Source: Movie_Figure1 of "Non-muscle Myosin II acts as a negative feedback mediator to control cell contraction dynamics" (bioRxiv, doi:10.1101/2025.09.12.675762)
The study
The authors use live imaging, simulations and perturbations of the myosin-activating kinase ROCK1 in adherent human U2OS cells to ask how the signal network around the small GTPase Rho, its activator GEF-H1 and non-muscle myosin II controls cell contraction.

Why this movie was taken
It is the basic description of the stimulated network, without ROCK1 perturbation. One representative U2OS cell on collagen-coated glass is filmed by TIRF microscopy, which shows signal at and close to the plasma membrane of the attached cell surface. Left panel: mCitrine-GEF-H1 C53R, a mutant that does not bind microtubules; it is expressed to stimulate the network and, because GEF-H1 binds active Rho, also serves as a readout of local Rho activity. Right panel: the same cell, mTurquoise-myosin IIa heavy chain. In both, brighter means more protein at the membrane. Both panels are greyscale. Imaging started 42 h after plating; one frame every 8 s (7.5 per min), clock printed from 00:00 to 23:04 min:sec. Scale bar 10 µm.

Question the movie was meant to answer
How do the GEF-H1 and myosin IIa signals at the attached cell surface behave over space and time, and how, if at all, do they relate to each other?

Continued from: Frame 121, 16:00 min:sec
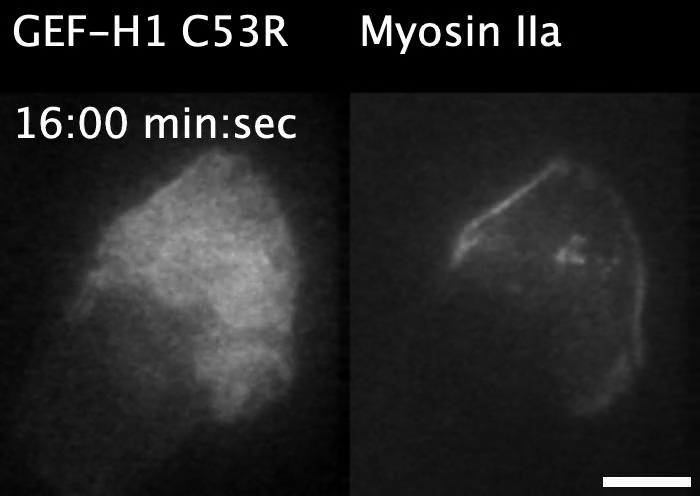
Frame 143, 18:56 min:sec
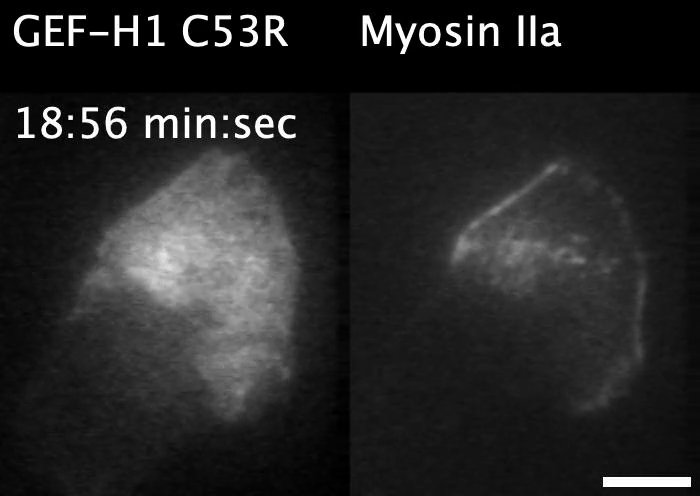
The network stays at rest for roughly another minute and a half, then fires a fourth pulse at the third pulse's original site, near the concave margin of the broad part. GEF-H1 remains nearly even through 17:28, is weakly raised there by 17:36–17:44, reaches about half its final rise by 18:00 and forms a distinct patch by 18:08. It is still bright at 18:56, so local Rho activity has probably risen again through positive feedback. The patch is smaller than the third pulse's before that one reached the junction, about 32 against 50 µm² at half-height, and rises about a third less, so this region may be only partly recovered.

Myosin IIa is sparse there at 18:00, a faint haze by 18:24 and a clustered meshwork by 18:56, reaching from the cable corner toward the persistent focus. Myosin assembly again trails GEF-H1, by about a minute at half-height, and any inhibition has not yet ended the pulse.

This site re-fires about 7 minutes after its previous onset, close to the roughly 8 minutes between onsets at the junction. Slow recovery may therefore help set the timing alongside a threshold. The junction stays quiet, and the outline shows no marked contraction.

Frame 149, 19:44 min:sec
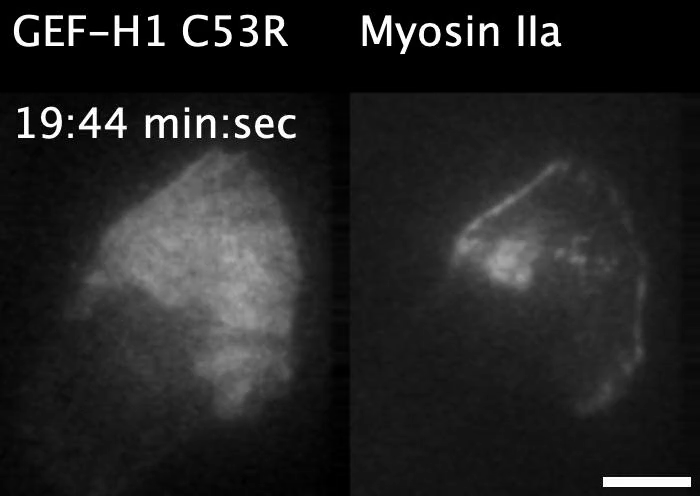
The fourth pulse switches from its Rho phase to its myosin phase: GEF-H1 leaves the membrane while myosin IIa condenses at the same site. The GEF-H1 patch stays intense until about 19:04, dims from 19:12, narrows to a remnant along the concave margin by 19:20–19:28 and is nearly level with its surroundings by 19:44, so local Rho activity has probably collapsed within about 40 s. Over the same period the loose, wide myosin meshwork becomes a brighter, compact mass, so myosin again peaks well after GEF-H1.

This opposite course fits delayed inhibition by myosin, with GAP-driven Rho inactivation still an alternative. The mass grows denser while its fainter outskirts, including those toward the persistent focus, thin out. Contraction may be drawing filaments together, but central assembly with peripheral loss would look similar.

Unlike the third pulse, this one has not clearly ignited the junction, so spreading is not automatic. The edge cables persist and the outline changes little.

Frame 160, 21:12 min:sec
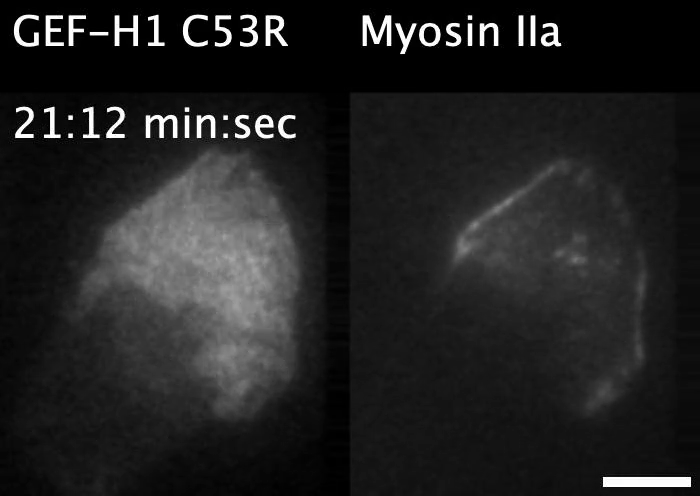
The fourth pulse ends as the earlier ones did: with GEF-H1 already back near its resting level, the myosin IIa mass comes apart. It stays bright and clustered at 20:00, its dense core a little smaller than before, then fades steeply to a patchy haze by about 20:32 and is barely above its surroundings by 21:12. Most of the myosin is thus lost within about a minute of the GEF-H1 collapse, probably because dephosphorylation now outpaces the reduced Rho-ROCK drive and filaments disassemble.

The mass shrinks from its side toward the persistent focus, leaving the last haze about a micrometre nearer the cable corner. The texture itself drifts only a few tenths of a micrometre, so some inward pull is possible, but transport toward the corner is unlikely to account for most of the loss, and no lasting contracted structure remains. The cables, the corner and the persistent focus remain, so this again is selective turnover rather than bleaching.

GEF-H1 stays almost even and builds no new patch, either here or at the junction. Myosin clearance once more fails to re-fire the network at once, consistent with a slower recovery step or a missing trigger. The outline changes little.

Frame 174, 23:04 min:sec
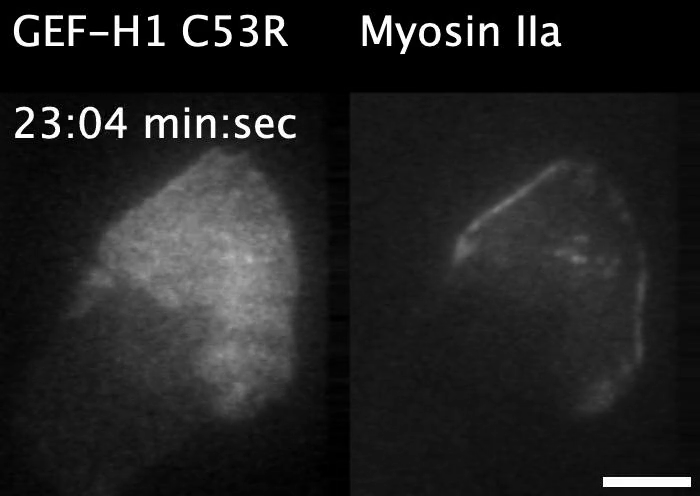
The network is at rest again as the movie ends. The last haze of pulse-assembled myosin IIa at the fourth pulse's site fades into the background by about 22:08. GEF-H1 stays broadly even, with only a slight, grainy elevation around the persistent myosin focus that never grows into a patch. The focus spreads into a short row of clusters toward the fainter edge cable, so this stable pool is slowly rearranging without a pulse.

The junction with the narrow lobe has now been quiet for over 11 minutes since its last onset, longer than its earlier interval of roughly 8 minutes. That weakens a regular local oscillator and fits excitable pulses, probably with slow recovery and variable triggering.

Over the whole movie, local GEF-H1 peaks are followed by myosin assembly tens of seconds later, then GEF-H1 loss, then slower myosin disassembly. This supports Rho-driven myosin assembly and is compatible with myosin feedback, but only perturbation can show that myosin ends the pulses.

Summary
In this U2OS cell, the network fires local pulses, probably because active Rho recruits more GEF-H1, while ROCK promotes slower myosin IIa assembly. A first pulse was under way in the broad part at 00:00; GEF-H1 left by about 01:30, but its myosin meshwork faded only by about 03:36. The second rose at the junction with the narrow lobe from about 03:28; GEF-H1 had largely fallen by 05:36, and myosin was a faint haze by 06:32 and nearly gone by 07:04. After about four minutes without a new GEF-H1 patch, the third began near the concave margin at about 10:24, raised the junction from about 11:20–11:30 and lost its GEF-H1 by 13:04; myosin lingered at the original site, nearly gone by 15:36. The smaller fourth rose near the concave margin from about 17:36, and GEF-H1 collapsed by 19:44, before myosin disassembled by about 22:08. Edge cables and an inner myosin focus persisted throughout. The outline barely moved, so strong whole-cell contraction was not evident.

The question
The movie answers the descriptive question clearly: both proteins pulse locally and are linked by a delay rather than simply coinciding. GEF-H1 rises first; myosin becomes visible roughly 15–50 s later, trails by about 40–70 s at half-rise and peak, keeps building as GEF-H1 falls, and outlasts it by about one to two minutes or more. Onsets at 03:28–04:24, 10:24–10:56, 11:28–12:16 and 17:36–18:56 show the lead best; 04:32–05:20, 12:16–13:04 and 19:04–19:44 show the opposite later courses. As the third pulse spreads, GEF-H1 is lost mainly where myosin is densest. Timing is irregular. The causal question is only partly answered: the order fits Rho-driven assembly and delayed myosin feedback. Other work in U2OS cells supports this, finding Rho activation within seconds of GEF-H1 targeting, myosin recruitment over minutes, and citing binding of the myosin motor domain to GEFs such as GEF-H1 as the inhibitory step (PMC7710677). GAPs could still end pulses here. This is one cell.

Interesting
Two myosin pools that may exchange: the edge cables and inner focus persist while pulse-built myosin comes and goes. Yet the cable stretch beside the junction is about a quarter brighter after the second pulse, and the cable corner, which weakens before the third pulse, stays brighter after it. Some pulse myosin may become stable in cables. The brightening is clear, the mechanism uncertain. Photoconversion of pulse myosin and FRAP of each pool could test it.

Preferred sites and conditional spread: all four pulses use the concave margin or junction. The third reaches the junction, where GEF-H1 then rises almost together, about 50 s after the first site; the smaller, weaker fourth does not. Local adhesion, actin or recovery state may set the threshold. I am moderately sure of the pattern, but four pulses are few. Optogenetic Rho activation at different sites and intervals, with actin and adhesion markers, could map it.

Assembly without visible shortening: the outline holds even as myosin condenses at 12:40 and 19:44, and meshwork texture shifts by less than about half a micrometre as it fades. Adhesions may balance the force, or contraction may stay internal and small. I am confident about the outline, unsure about force. Traction force microscopy with actin tracking could distinguish these.

